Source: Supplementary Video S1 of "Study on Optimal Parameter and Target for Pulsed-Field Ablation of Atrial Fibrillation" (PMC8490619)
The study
The authors apply high-voltage electric pulses (pulsed-field ablation, PFA) to rat myocardial H9C2(2-1) cells and rat aortic smooth muscle A7r5 cells, as suspensions or as monolayers, and compare pulse modes and field strengths; they also test PFA in minipigs.

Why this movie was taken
To follow a monolayer right after PFA. H9C2(2-1) cells grown on a porous culture insert were preloaded with the calcium probe OGB-1, pulsed (500 V/cm in the Methods; the pulse mode of this movie is not stated) and imaged immediately under a confocal microscope. The text gives 30 images, 10 s apart; this file has about 15 distinct frames and no printed clock, so its frame interval is unsure. Single grey panel that looks like transmitted light rather than probe fluorescence (not stated). Red dots, lines and printed distances are the authors' annotations for three selected cells. Scale bar 100 µm.

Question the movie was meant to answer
What, if anything, happens to the shape and position of the monolayer and its cells in the minutes after PFA?

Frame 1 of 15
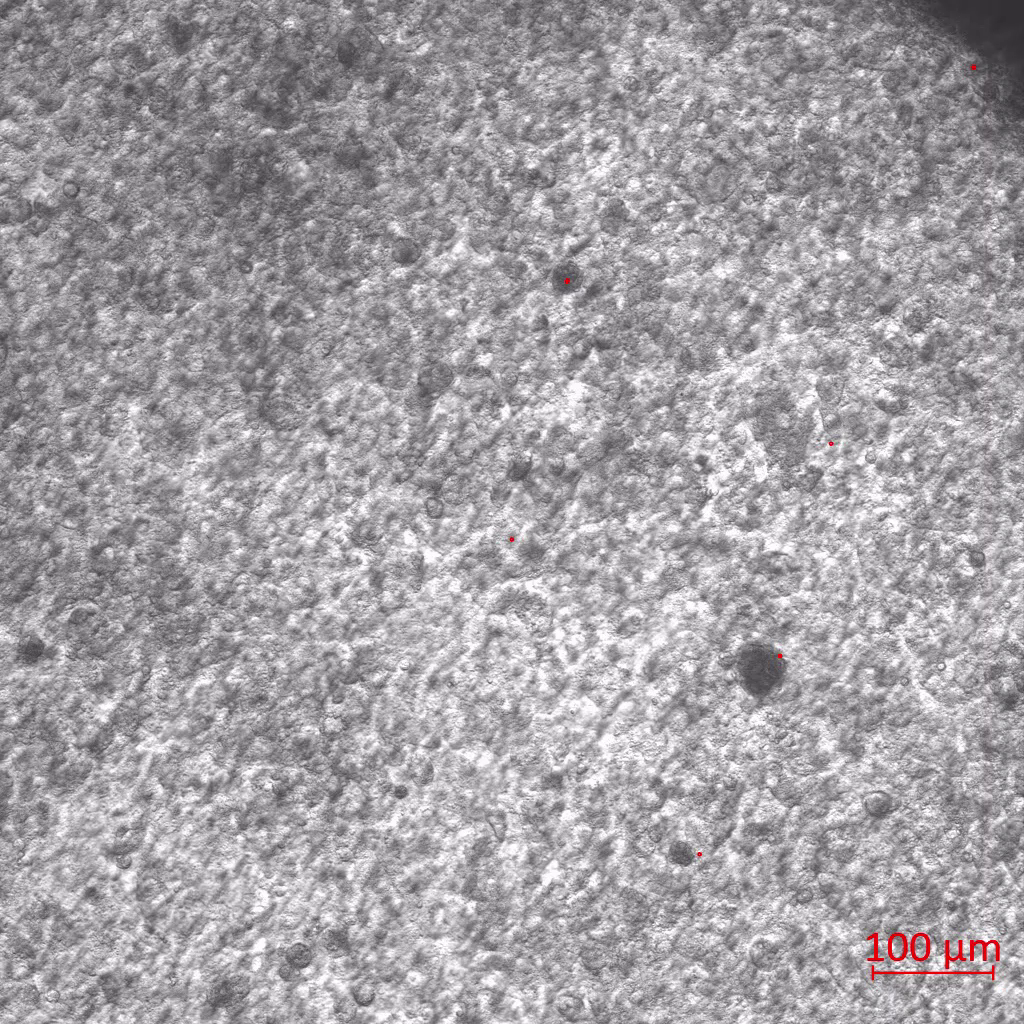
This is a sheet of H9C2 cells, a myoblast line from embryonic rat heart, grown on a porous membrane. Such cells normally lie flat and spread, held to the substrate by integrin adhesions and to neighbours by cell-cell contacts, with actomyosin keeping the sheet under tension. A strong electric pulse opens pores in the plasma membrane. From other work, calcium and water then enter, potassium and ATP leak out, and the actin cortex can be disrupted or made to contract, so cells may swell, bleb, round up or let go. The movie asks whether such damage changes the sheet's shape or shifts its cells in the first minutes.

The pulses have already been given, so there is no untreated baseline here. The sheet still looks nearly continuous, with no obvious tear, though individual borders are hard to trace because the porous membrane probably adds to the grainy texture. Scattered round bodies and a dark clump about 40 µm across, too large for a typical single rounded cell, are probably rounded or dead cells and aggregates; some may predate the pulses. The dark corner could be the insert's wall or the sheet's edge. Contrast reflects light transmission, so OGB-1 calcium cannot be read. Only later frames can show movement.

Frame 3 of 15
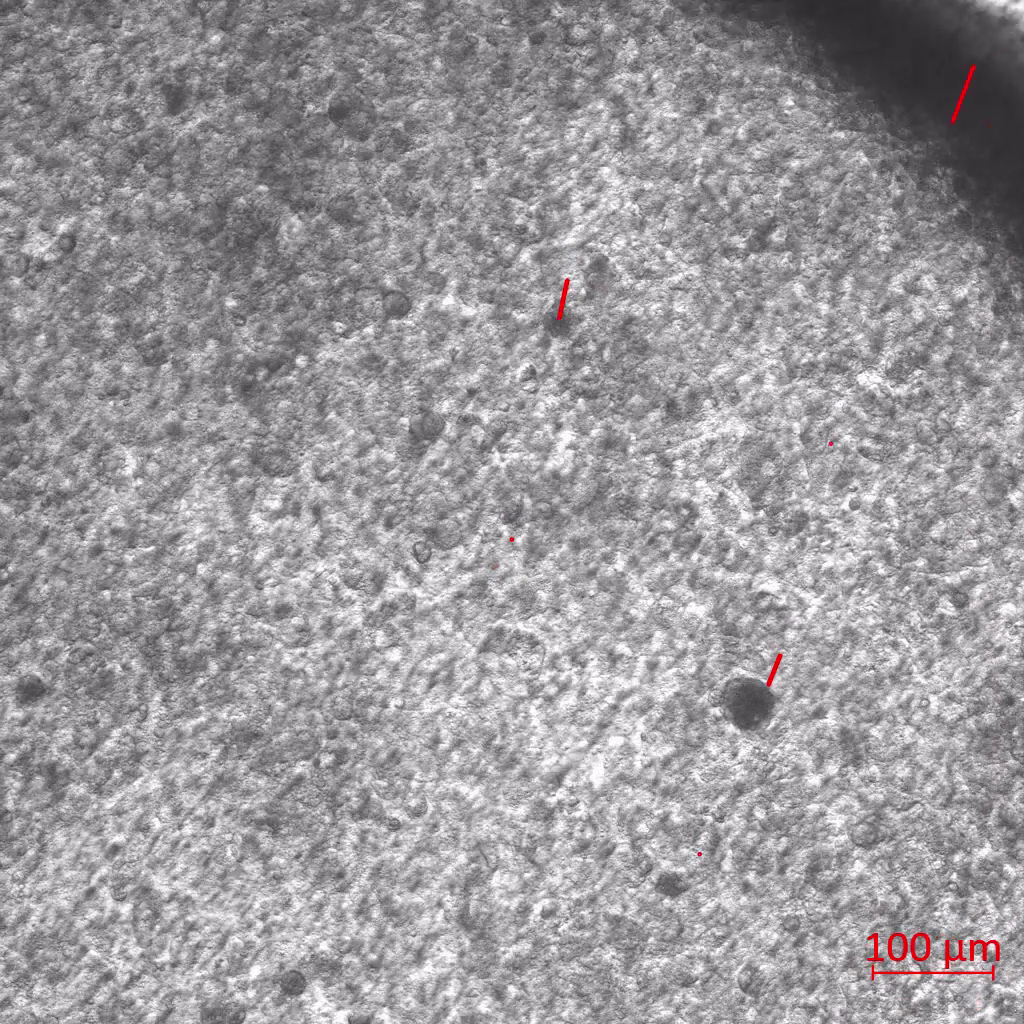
The H9C2 sheet is shortening as a connected layer and drawing away from its edge, rather than breaking into single rounded cells. Recognisable cells and the dark clump travel the same general way in both steps, keeping their neighbours with no obvious tear. Cells nearer the upper margin move about 45–50 µm, the clump about 30 µm and cells near the lower margin about 25 µm. That gradient compresses the layer by nearly 4% along the retraction and by almost 2% parallel to the edge. A faint speckle beneath the cells, from the porous membrane, stays in place meanwhile, so the cells slide over a still membrane; neither stage drift nor bending of the insert explains the motion.

The dark rim moves inward too, and brighter, apparently cell-free space opens behind it. This favours a thick or curled sheet edge over the insert wall, which the first note left open. Probably the pulses weakened adhesion, releasing existing actomyosin tension, while calcium entry may have activated myosin through myosin light-chain kinase. Neither is measured here.

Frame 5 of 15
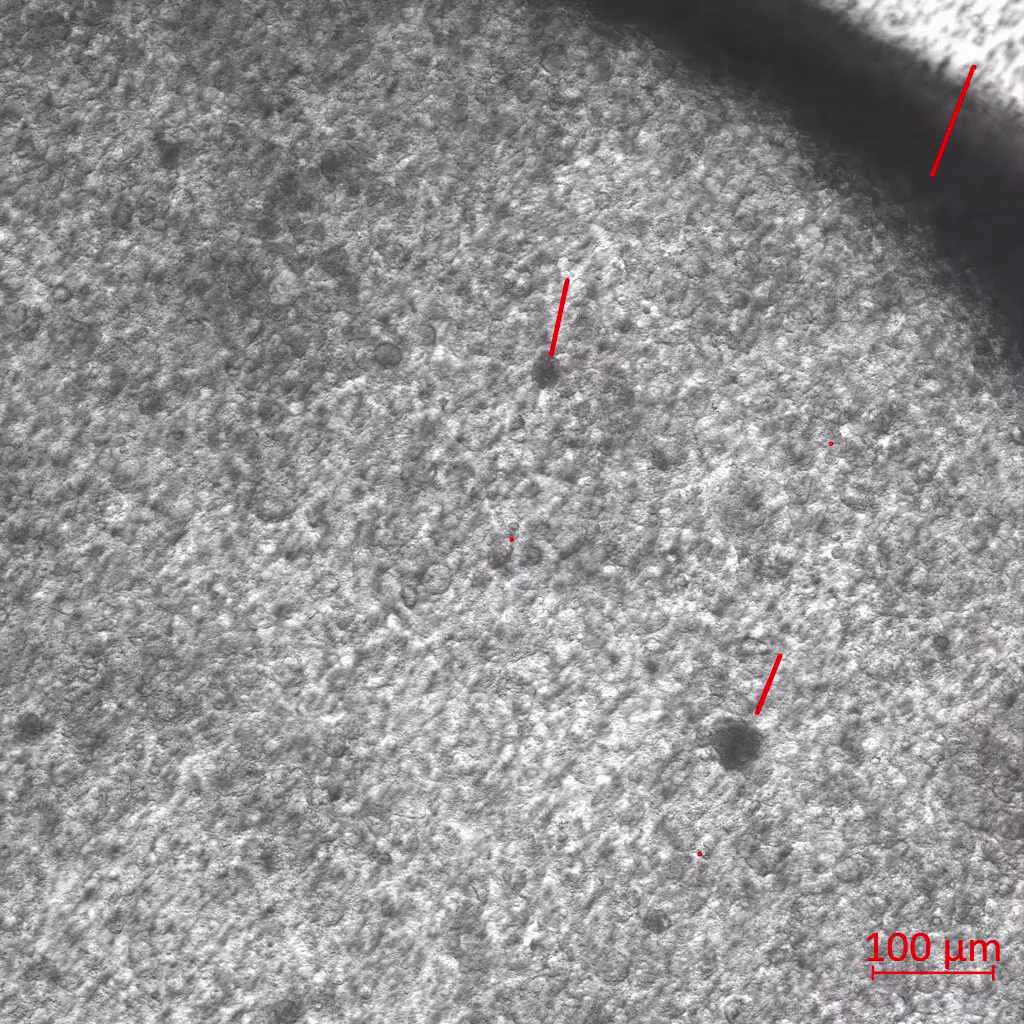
The H9C2 sheet retracts at its fastest so far, and more of its interior is now joining in. Recognisable cells near the upper margin shift another 43–49 µm, as before, while the clump moves about 35 µm and cells near the lower margin about 30 µm, both more than previously. The deep cells now cover about two-thirds of the distance of those near the edge, against half before, so the pull is probably reaching further inward as adhesions give way. The second step is already about 10% shorter than the first, the earliest hint that the pace has peaked. The sheet is still compressing by a few percent; cells keep their neighbours and no tear appears.

The dark rim's inner border advances about 65–70 µm, some 15 µm more than the cells beside it, as if the edge were thickening or rolling up and taking in more cells. Behind it, the wider cleared space shows a fine speckle, probably bare porous membrane, which supports peeling of the layer.

Motion sustained over these steps suits lasting tension acting on a loosened sheet better than a brief twitch. Active myosin contraction and passive recoil remain indistinguishable here.

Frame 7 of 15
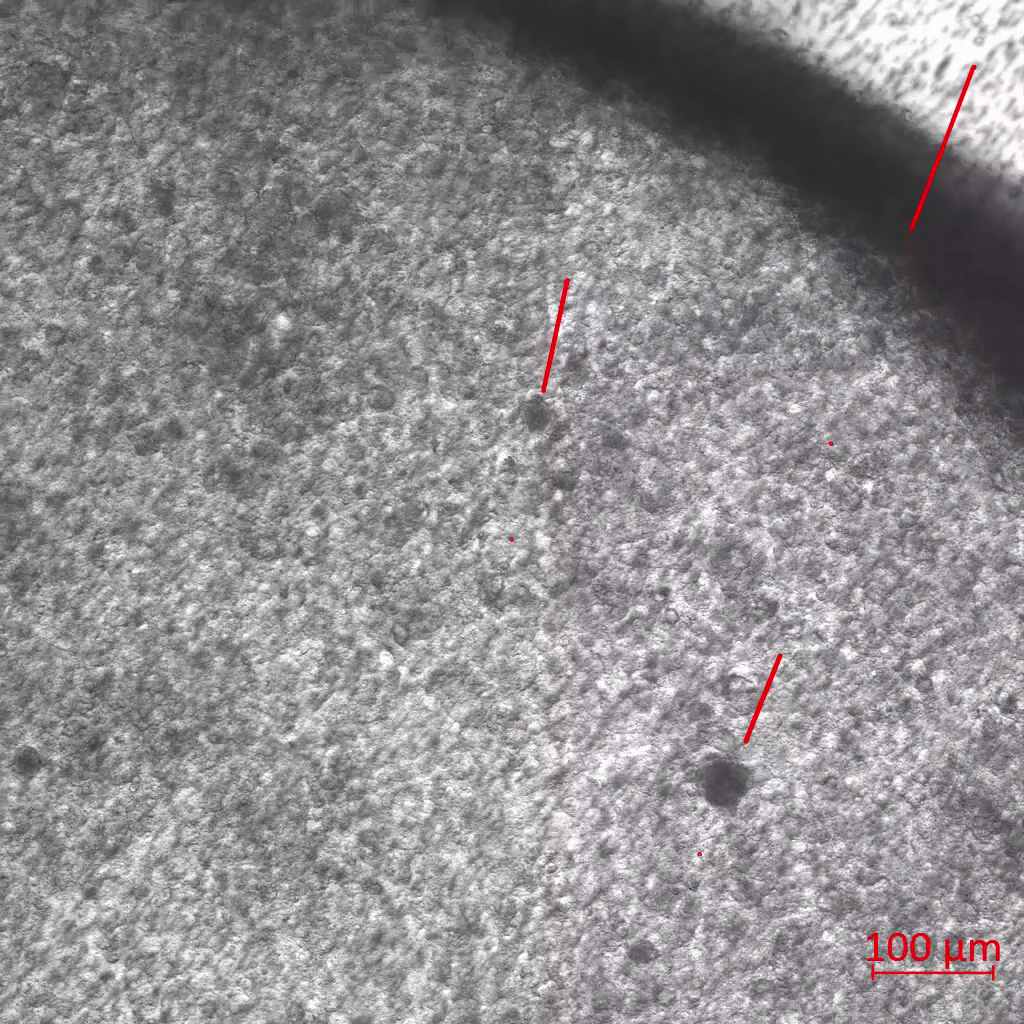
The H9C2 sheet is still contracting, but it has begun to slow. The upper dark cell moves about 36 µm over these two steps, against 43 µm before, cells next to the rim about 42 µm against 49, the clump 31 against 35 and cells near the lower margin about 27 against 30. Cells at every depth lose roughly 10–15% together, so the whole layer is losing pace, not just one part that has caught on the membrane. The upper dark cell draws slightly nearer to cells near the lower margin, shortening the layer between them by another 2–3%.

Recognisable cells keep their neighbours, so cell-cell contacts still carry the load while grip on the membrane probably fails.

The dark rim moves inward at the same pace as the cells beside it and keeps a roughly constant width, enlarging the cleared space. This weakens my suggestion that it is steadily thickening or rolling up; a fold already formed may simply be dragged along. Slowing this early would suit a prestressed sheet giving up its tension against viscous drag, but fading myosin activity could look alike.

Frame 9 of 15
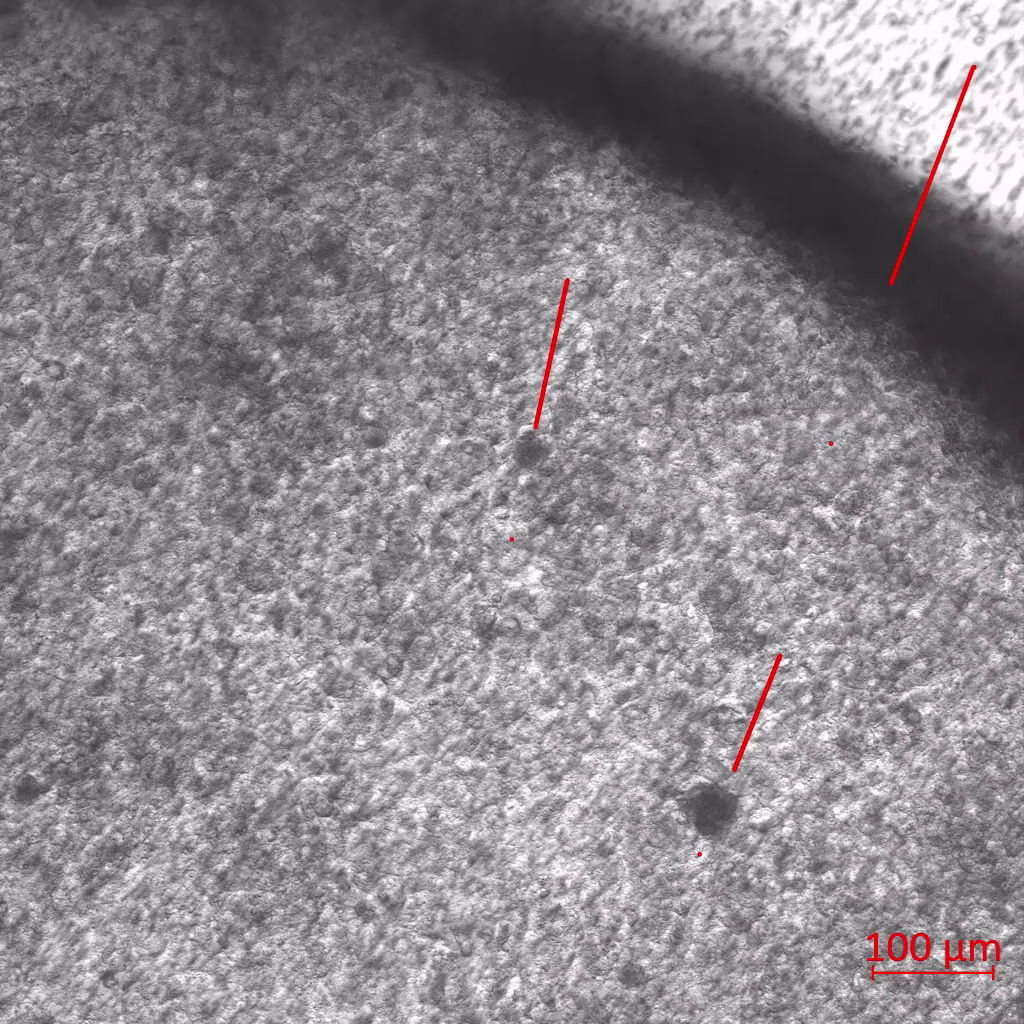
The H9C2 sheet is contracting along two axes, drawing together parallel to its edge as well as away from it. The clump moves inward and sideways, while a dark cell far to its side moves almost straight inward, shortening the layer between them by about 1.4%. The span from the upper dark cell to one near the lower margin shortens by another 2–3%. Converging paths suit a disc-like sheet pulled toward a centre outside the field, with cell-cell contacts still carrying tension.

The pace keeps easing: the upper cell advances about 31 µm, the clump 25 µm and the far cell 22 µm, each some 15–20% less than over the previous two steps. The rim recedes by just under 40 µm at roughly constant width, again favouring a fold that is dragged along.

Marks in the widening cleared space stay put as the rim recedes, confirming on bare membrane that the cells slide over a stationary support. The driving tension is probably falling, or the remaining grip and drag are taking a larger share of it; active shortening and slow recoil remain unresolved.

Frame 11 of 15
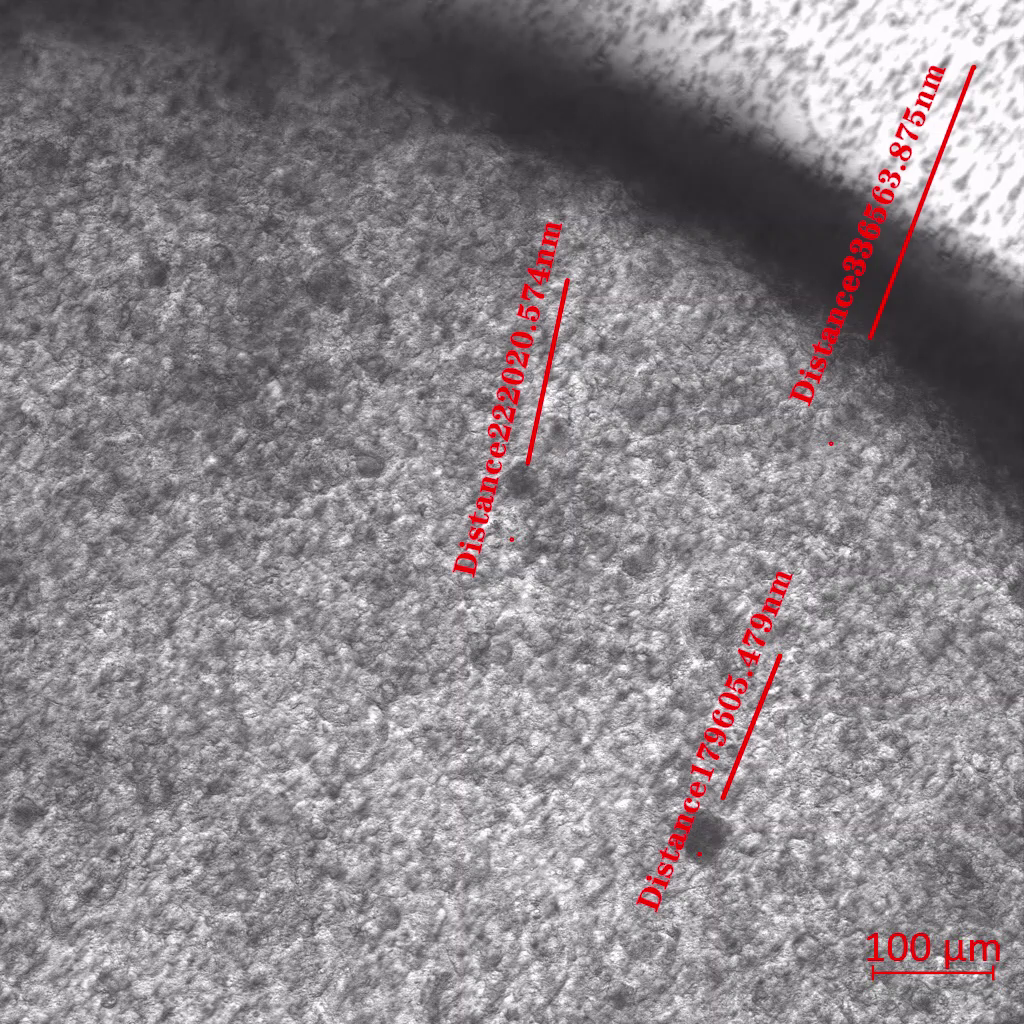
The H9C2 sheet is still contracting as one connected layer while losing speed in small, regular amounts. The clump moves about 21 µm over these two steps, against 25 µm before, the upper dark cell about 25 µm against 31, and the far dark cell 19 µm against 22. Each two-step interval since the pace began to fall has been roughly 15% shorter than the last, with no sudden stop and no reversal.

The sheet still shortens on both axes: by nearly 2% along the retraction and a little over 1% parallel to the edge, where the clump and the far cell draw closer. The rim recedes by about 30 µm and bares more membrane. The distances the authors print here belong to the ends of their lines, which lengthen evenly, not to where the cells are now.

A constant fractional loss of speed suits a prestressed sheet relaxing against viscous drag. Surviving adhesions, resistance to compression or ATP leakage limiting myosin could also brake it.

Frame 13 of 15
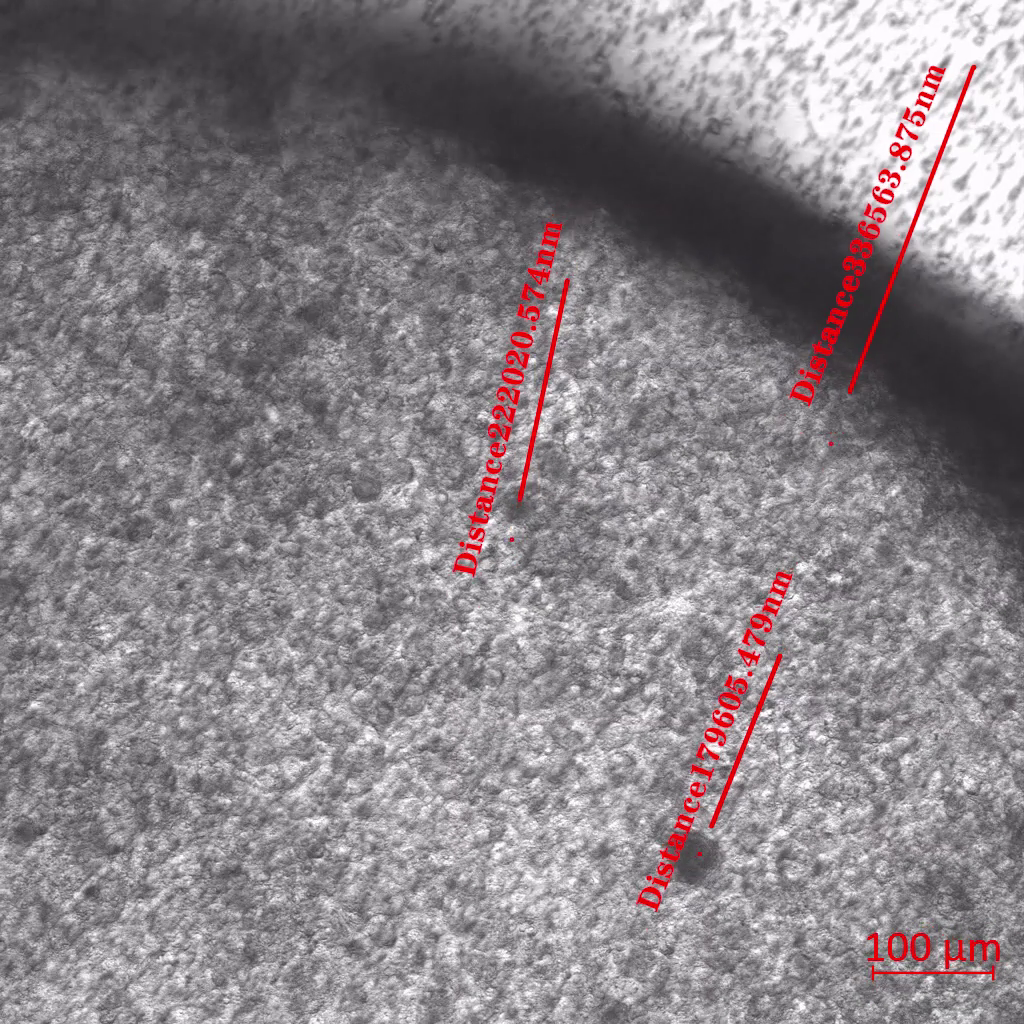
The H9C2 sheet is still retracting as one piece and keeps losing speed at the same gradual rate. The clump moves about 17 µm over these two steps, against 21 µm before, with the second step slightly shorter than the first. The upper dark cell moves about 21 µm (previously 25 µm) and a dark cell far to the clump's side, deeper in the sheet, about 16 µm (previously 19 µm).

The edge still outruns the interior, with the rim receding by roughly 25 µm at near-constant width and baring more membrane. The layer between the upper cell and the clump shortens by another 1.4%, and the span from the clump to the far cell by about 1%, so compression continues on both axes without a visible tear.

A gradual decline with no reversal suits stored tension relaxing against viscous drag and remaining adhesions. Fading myosin activity, perhaps from ATP loss, would look the same. The cells have not re-spread, so nothing yet suggests recovery.

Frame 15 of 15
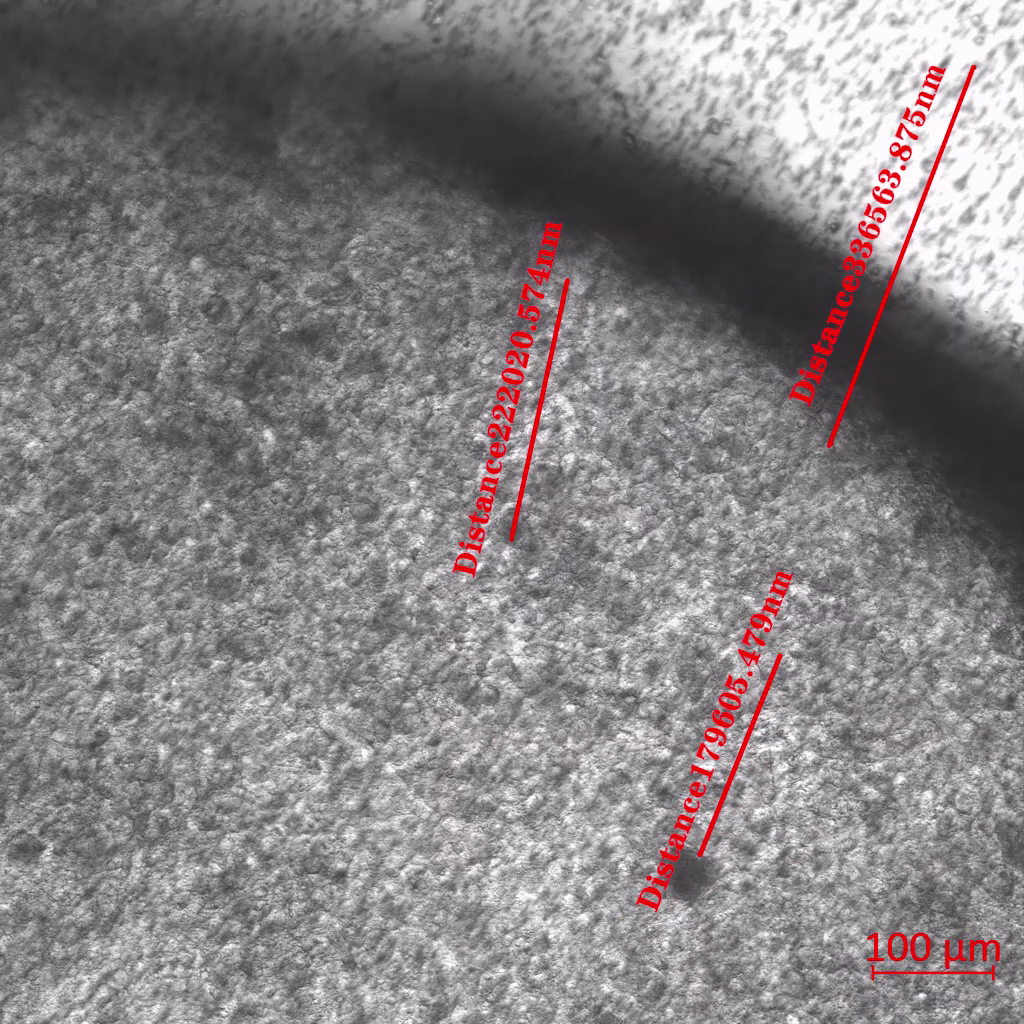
The H9C2 sheet is still retracting when the movie ends, and it is still slowing. The clump moves about 15 µm over these two steps, against 17 µm before, the upper dark cell about 18 µm against 21, and the far dark cell about 13 µm against 16. The spans from the upper cell to the clump and from the clump to the far cell each shorten by about another 1%, so the layer is still compressing on both axes.

The authors' final distances, about 222 µm at the upper interior cell and 180 µm at the clump, agree with where those cells have arrived. Their 337 µm near the edge is more than I can follow there: the rim's inner border has receded about 300 µm and the nearest traceable cells just inside it about 245 µm. Retraction is still greatest toward the free margin. Surviving cell-cell contacts keep the layer whole while its grip on the membrane probably fails, letting actomyosin tension draw it inward.

Continued motion suggests that tension is not spent. Active contraction and slow recoil remain unresolved, and without an unpulsed sheet, this movie alone cannot prove that PFA caused the retraction.

